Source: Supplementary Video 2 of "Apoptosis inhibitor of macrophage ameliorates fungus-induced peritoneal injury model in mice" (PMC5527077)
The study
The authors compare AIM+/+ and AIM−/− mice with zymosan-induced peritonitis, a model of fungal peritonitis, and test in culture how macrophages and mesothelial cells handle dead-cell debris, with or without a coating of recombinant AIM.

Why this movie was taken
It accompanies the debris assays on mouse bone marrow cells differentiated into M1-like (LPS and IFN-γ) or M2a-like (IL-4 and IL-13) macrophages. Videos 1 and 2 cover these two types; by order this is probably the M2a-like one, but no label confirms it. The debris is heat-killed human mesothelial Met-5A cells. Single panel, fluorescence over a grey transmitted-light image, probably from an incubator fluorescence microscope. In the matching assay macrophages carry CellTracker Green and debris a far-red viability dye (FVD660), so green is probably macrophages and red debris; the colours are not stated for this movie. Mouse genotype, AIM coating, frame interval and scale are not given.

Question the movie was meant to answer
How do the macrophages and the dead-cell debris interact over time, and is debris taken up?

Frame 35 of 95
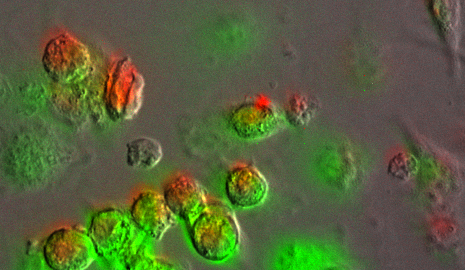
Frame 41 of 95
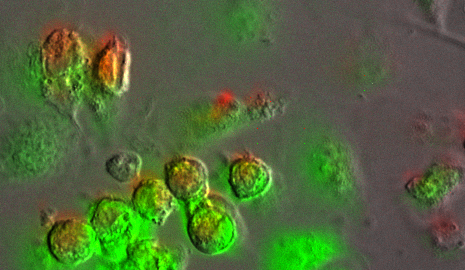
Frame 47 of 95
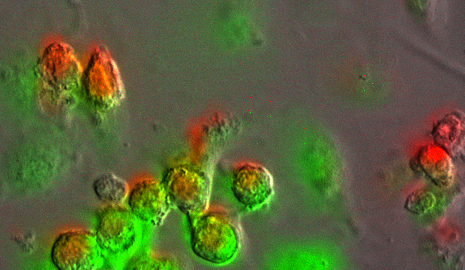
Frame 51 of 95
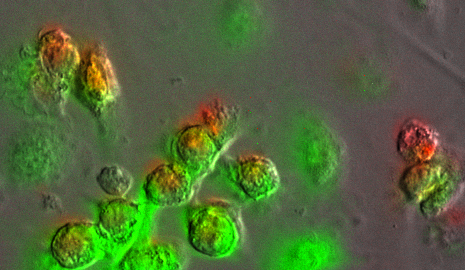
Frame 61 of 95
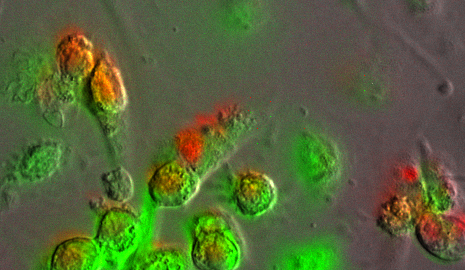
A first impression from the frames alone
Apparent whole-body uptake of a debris body nearly as large as the macrophage, at a joint between two macrophages. Seen: a body that began with FVD660 alone gains a clear rim and CellTracker by frame 41, before the fragment-bearing macrophage clearly spreads over it at frames 43-47. The body is then carried up that cell's trunk and loses its smooth rim by frames 54-57, leaving a core in the sheet. The large lower cell already had a CellTracker-positive lobe at its base. Inference: one macrophage may start the covering and another take the prize, by competition or handover. A surface fold, or a focus change at frames 38-41, could mimic part of this.

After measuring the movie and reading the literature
Macrophage pulls a dead cell from its neighbour
In one filmed event, a dead cell that had stuck to one macrophage for about 20 frames was covered by a second macrophage and carried away, although whether the first had begun to eat it could not be tested.

Three things cannot be tested in this movie: which macrophage's membrane covers the dead cell, since both are green; whether it ends sealed inside, since there is one plane; and whether the first macrophage was eating it or only stuck to it.

What is seen is one clear change of holder among six red-bearing bodies I could follow. A second is possible; four showed none.

The target is a red body, nearly green-free above at the start. At frames 17-19 a sharp-looking green contact appears where it meets the large lower macrophage, about 20 frames earlier than the first reader reported. It stays below and looks like a stalled cup. The measurement does not prove that: after subtracting nearby glow, the lower contact's ranges cross zero under small centre shifts, and an earlier right-sector excess fell after frame 24.

A second macrophage, carrying a red fragment, spreads from above; faint ruffles are near the body at frames 35-36. Glow-subtracted green on the upper rim is 1 [-7,6] at frame 39 and 40 [28,50] at frame 44, a robust rise. At frame 41 it is 17 [2,32], so the first reader's claim that the body was already green before contact is neither shown nor excluded. A clear rim climbs from the lower joint to the upper right by frame 41, which favours that reader, but it becomes continuous with the second cell's edge at 43-44.

At frames 49-50 the link to the lower cell thins to a strand and the body moves up the second cell's trunk behind a smooth outline. It stays with that cell to frame 95. The neighbouring body then joins it, leaving a green stalk, but it was yellow early and may be a macrophage holding debris.

Focus shifts a little at frames 41-44 and the left neighbour also gains some green, 125 to 141. An isolated body stays nearly level, 98 to 104, while the target goes from 70 to 107. Focus does not explain the body's displacement.

Neither other movie shows a change of holder. The paper uses the videos to illustrate uptake and counts it by flow cytometry. The nearest opened paper reports several fly macrophages clearing one fragmenting corpse. What remains as new is one event with a whole heat-killed cell. Two-colour macrophages, with z-stacks and a pH-sensitive debris dye, would test the takeover.

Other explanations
Shares add to 100% with the 65% above.
1. A covered the whole body first and then passed it on (12%). For: the rim from the joint caps the upper right at f41, and green at f40-41 is already slightly raised. Against: green is much stronger by f44, led by the upper left near B's sheet.
2. Body ends on or under B's sheet rather than inside (15%). For: single plane, outline fades at f54. Against: it stays with B through rounding and respreading to f95.
3. A and B, or B and debris-laden cells, partly fused (5%). For: the neighbour is already yellow early and may itself be a macrophage holding debris. Against: A and B separate at f49-50.
4. Focus or display change with overlap only (3%). For: sharpness rises at f41-44 and the left neighbour's green rises slightly. Against: the isolated body's green is nearly level, and the body is physically displaced and carried away.
Adhesion alone versus a stalled cup for A is not a separate rival here: the tests cannot tell them apart.

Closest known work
Nearest: PMC7612538 (opened). In fly embryos, multiple macrophages were often required to clear a single fragmenting apoptotic corpse. Same: several phagocytes at one corpse. What is left as new: one whole heat-killed cell, attached to one mouse macrophage and carried off by another, in one clear event.
PMC7262594 (opened): sheet-like engulfment of large corpses; scar/arp3 mutants 'nibble' for hours. No takeover in the passages read.
PMC6746390 (opened): neutrophil-to-macrophage shuttling of fungal spores by tether and phagosome transfer; cargo was already internal.
PMC1976318 (opened): lateral transfer of Cryptococcus between macrophages, 4 events with 177 cells monitored; live, internal cargo.
PMC6396166 (opened): mouse bone marrow macrophages engulf heat-killed thymocytes; necrotic and apoptotic targets compete.
PMC10952863 (opened): review stating that fly embryonic macrophages essentially compete for available corpses.

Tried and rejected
Glow subtraction as proof that frame-41 green is only glow: withdrawn; with centre shifts f41 is 17 [2,32], intermediate. Glow subtraction as proof of a lower cup: failed, ranges cross zero. The left neighbour as a second clear takeover: downgraded, as it was yellow early and may be a macrophage holding debris. Red-core shrinkage as digestion: rejected because red brightness jumps, a second core joins and background R/G falls 0.84 to 0.68. Video 1 as a repeat: rejected; the red-bearing body blebs first and only one engulfing cell is seen. 'Nearly as large as the macrophage': true only of the rounded cell body (about 52 x 37 px at frame 28 against about 40 px); the spread cell is much longer.

